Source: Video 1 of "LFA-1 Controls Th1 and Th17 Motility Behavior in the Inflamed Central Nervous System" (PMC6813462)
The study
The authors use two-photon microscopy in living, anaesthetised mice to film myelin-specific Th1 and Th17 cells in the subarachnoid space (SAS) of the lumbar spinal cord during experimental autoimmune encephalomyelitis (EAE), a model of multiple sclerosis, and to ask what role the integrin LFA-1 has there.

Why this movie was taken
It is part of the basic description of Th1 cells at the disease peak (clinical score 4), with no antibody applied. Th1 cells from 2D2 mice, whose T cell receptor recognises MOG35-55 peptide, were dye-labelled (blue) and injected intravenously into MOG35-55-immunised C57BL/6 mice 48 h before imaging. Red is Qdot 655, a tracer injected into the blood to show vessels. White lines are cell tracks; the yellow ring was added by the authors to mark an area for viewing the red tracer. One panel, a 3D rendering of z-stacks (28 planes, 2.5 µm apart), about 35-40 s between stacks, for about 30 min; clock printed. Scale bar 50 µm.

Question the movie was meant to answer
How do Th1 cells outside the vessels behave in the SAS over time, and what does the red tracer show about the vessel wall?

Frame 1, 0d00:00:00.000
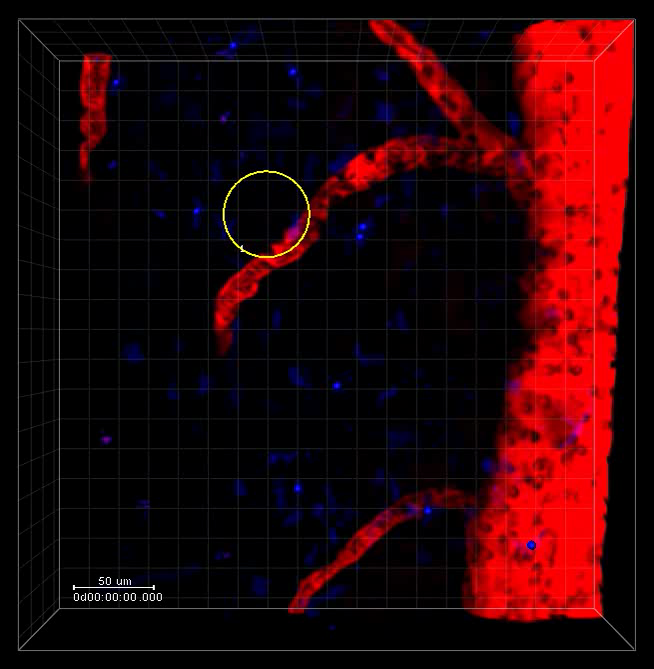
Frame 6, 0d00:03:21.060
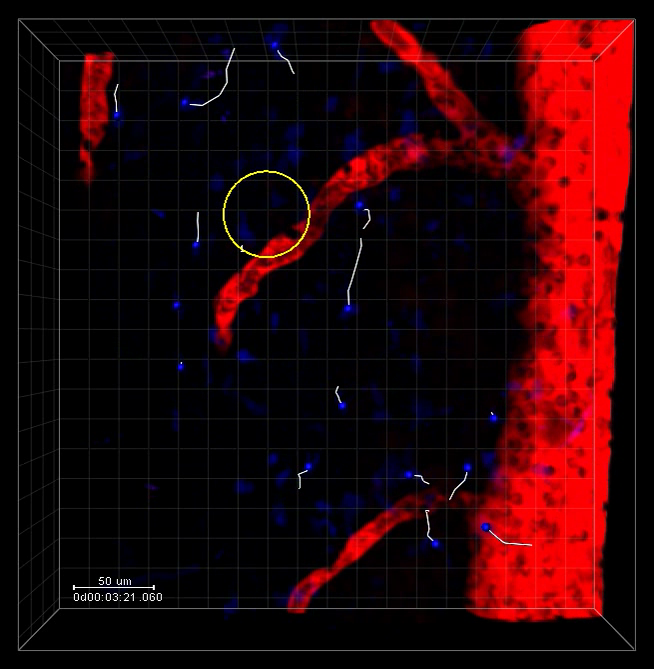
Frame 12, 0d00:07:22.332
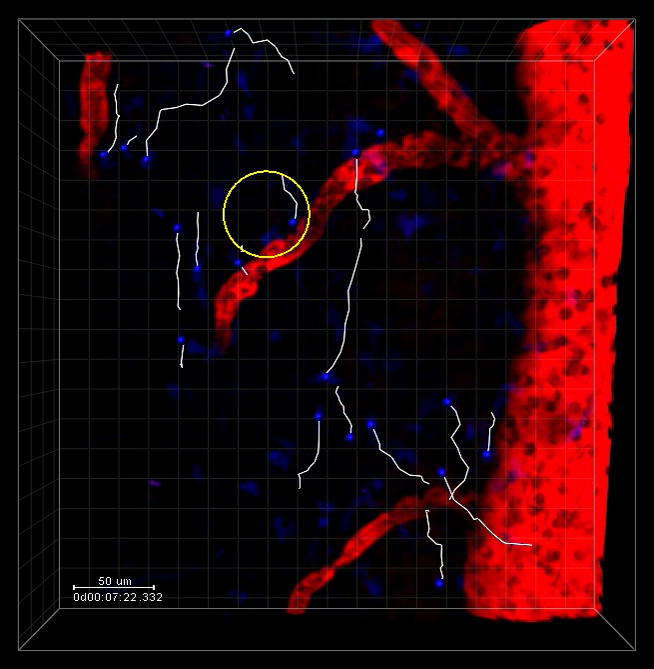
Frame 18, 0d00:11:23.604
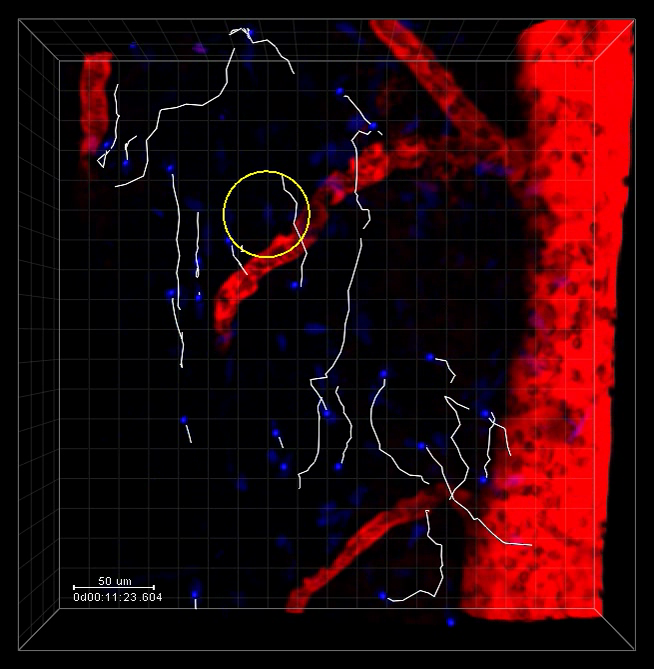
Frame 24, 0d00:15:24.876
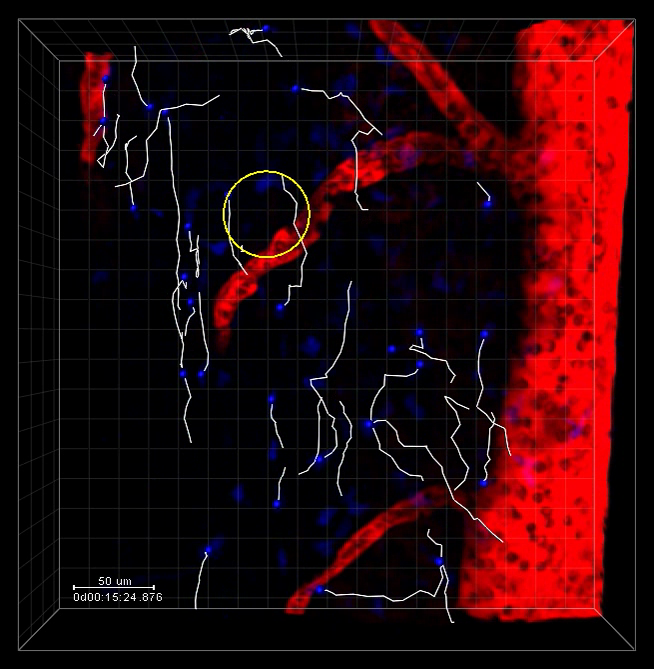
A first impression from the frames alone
Possible slow exit of a Th1 cell: a dye-labelled body lingers over the branch, then a tracked cell appears at the same edge. Seen: an untracked dye-labelled body, or a succession of them, overlies the branch root with little movement in most stacks from 0:00. It lies nearer the lower edge by about 10-13 min. At 13:24 a tracked cell first appears just outside that edge, pauses, and later runs into the SAS at about 10 µm/min. Inference: this could be a long intraluminal or intramural dwell followed by diapedesis, with a switch from near arrest to fast crawling. If so, it is the best candidate crossing in the movie, and it shows no strong tracer escape at that spot. The earlier notes treated only the last step. Identity of the body between stacks and its depth are unproven, and a dye patch still overlies the branch when the tracked cell is first shown.

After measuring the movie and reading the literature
Slow cells crawl over a vessel, exit unproven
The dye spot that seemed to wait in a vessel wall and then escape is at least two immune cells creeping over the branch in turn; one of them starts and ends outside the vessel outline, so the movie gives no good evidence of a cell leaving the blood, though it cannot exclude it.

The test this claim needs, sections showing which side of the vessel wall the cell is on, cannot be run on a projected movie. What follows is what the pixels allow.

T cells that leave leptomeningeal vessels often stay on the outer face of the vessel. The first reader saw dye lingering over the root of a branch, then a tracked cell starting at the same edge, and proposed a slow exit from the blood.

The dye is real, but it is not one lingering body. A is over the branch at 0:00, reaches the lower edge by about 5-6 min, follows it and becomes the tracked cell. B is in the dark gap above the branch at 0:00, moves over the root, trails A, turns back across the branch and is in the dark again by frame 28. C passes from beside the vein over its edge to the dark gap. So 2 of 3 followed bodies are seen off, over and off the vessel outline. A, the one at issue, is seen only over and then off.

A was slow rather than arrested: 3.5 µm/min before frame 21 and 8.7 after, with 4 of 19 early steps under the arrest limit. B also sped up, from 4.7 to 7.8. The clock time 13:24 is when the authors placed their spot; the body was there one frame earlier.

Tracer at A matches dye-free spots on the root (median percentile 0.41 against 0.38). This gives no support for a cell displacing plasma, but it is weak: no luminal dye cell was available for comparison, and B, which began off the vessel, shows more reduction than A. Faint haze rises below the root near the time of exit, and also further below.

Identity is the other weak point. A and B come within 8-10 µm in frames 3-6 and 18-21. Prediction across the contacts only mildly favours no swap. One swap would make the tracked cell the one that began off the vessel.

Video_2 is the same recording. In two independent movies 8 of 189 and 8 of 124 tracks pass over a vessel and off again.

The paper names perivascular motile cells as a class, excluded the very few luminal crawlers it found, and could not separate cuff cells from extravasated ones. Fig 4A draws only the late track. Published diapedesis takes 10-30 min after arrest, so timing does not exclude an exit.

Most likely (about 75%) A was already outside. Exit remains possible (about 15%). The cause of the speed change is untested. Interest is low unless raw sections show A inside the lumen.

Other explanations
Rival 1, A exits the vessel (about 15%). For: A is over the branch from frame 1, straddles the edge and ends outside; 4 of its 19 early steps are at or under 2 µm/min; published diapedesis takes 10-30 min after arrest, which fits the time available. Against: A mostly moves (3.5 µm/min); its neighbour on the same stretch began off the vessel; no tracer gap at A; the paper found very few luminal crawlers.

Rival 2, A and B exchanged at one contact (about 10%, mostly compatible with the main reading). A single swap makes the tracked cell the one that began off the vessel; swaps at both contacts restore A.

Rival 3, debris or autofluorescent resident cells (under 5%). Against: 26-30 µm net movement and shape change.

Rival 4, drift or decoding fault (under 2%). Against: 0-0.1 px shift in the sampled frames.

Tracer: haze below the root rises from 2.2 to about 5 of 255 around frames 17-26, the time of the proposed exit. A box further below also rises (2.0 to 3.1, then 4.5), so it is not local to that spot; a far-left box does not (0.0 to 0.1). The ring box, which includes some vessel, rises from 23 to 55 by frames 37-40. The reader's "no strong tracer escape" holds; a weak rise does exist.

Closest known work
PMC6813462 (source, opened) is nearest: motile Th1 cells on the abluminal vessel wall. What is left as new: only the path of these particular cells (one cell trailing another over one branch root, then parting), which the paper does not describe.
PMC5387098 (passages opened): 2D2 T cells in cervical cord microvessels; luminal crawling at 8-15 µm/min; diapedesis 10-30 min after arrest, scored in 3D from a protrusion outside the labelled lumen. Same T cell receptor line and disease; differs in that the lumen boundary was resolved.
PMC5116921 (review, passages opened): after extravasation T cells keep scanning the abluminal vessel surface and pial membrane. The primary rat studies were not opened.
PMC10151683 (passages opened): same laboratory, Th1/Th17 adhesion and SAS motility; no matching event in the passages read.
PMC7694901 (passages opened): no match in the passage returned.
PMC9672103 (abstract only): neutrophils moving abluminally along pericytes; different cell and tissue.

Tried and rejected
Red test: no gap at A, and A matches random dye-free spots, but B (off the vessel at start) shows more reduction than A, there is no known luminal dye cell as positive control, and the dark-gap control was selected for darkness. Video_2 as replicate: rejected, same recording and same red channel. Identity test: step costs favour no swap but depend on the linker; prediction across contacts only weakly favours it. First automatic track of C stuck at frame 18; redone with a lower threshold. Tracer haze as a local exit marker: also rises further below. Track births: in the main movie 6 of 29 later-starting tracks begin over or within 10 px of a vessel, a zone filling 0.30 of the field, so no excess; but 19 of 136 in Video_3 (zone 0.15) and 13 of 80 in Video_5 (zone 0.10; a slight excess, 16%). Dye was visible near the start one frame before in 16 of 29, 109 of 136 and 71 of 80; nearby dye could belong to another cell.

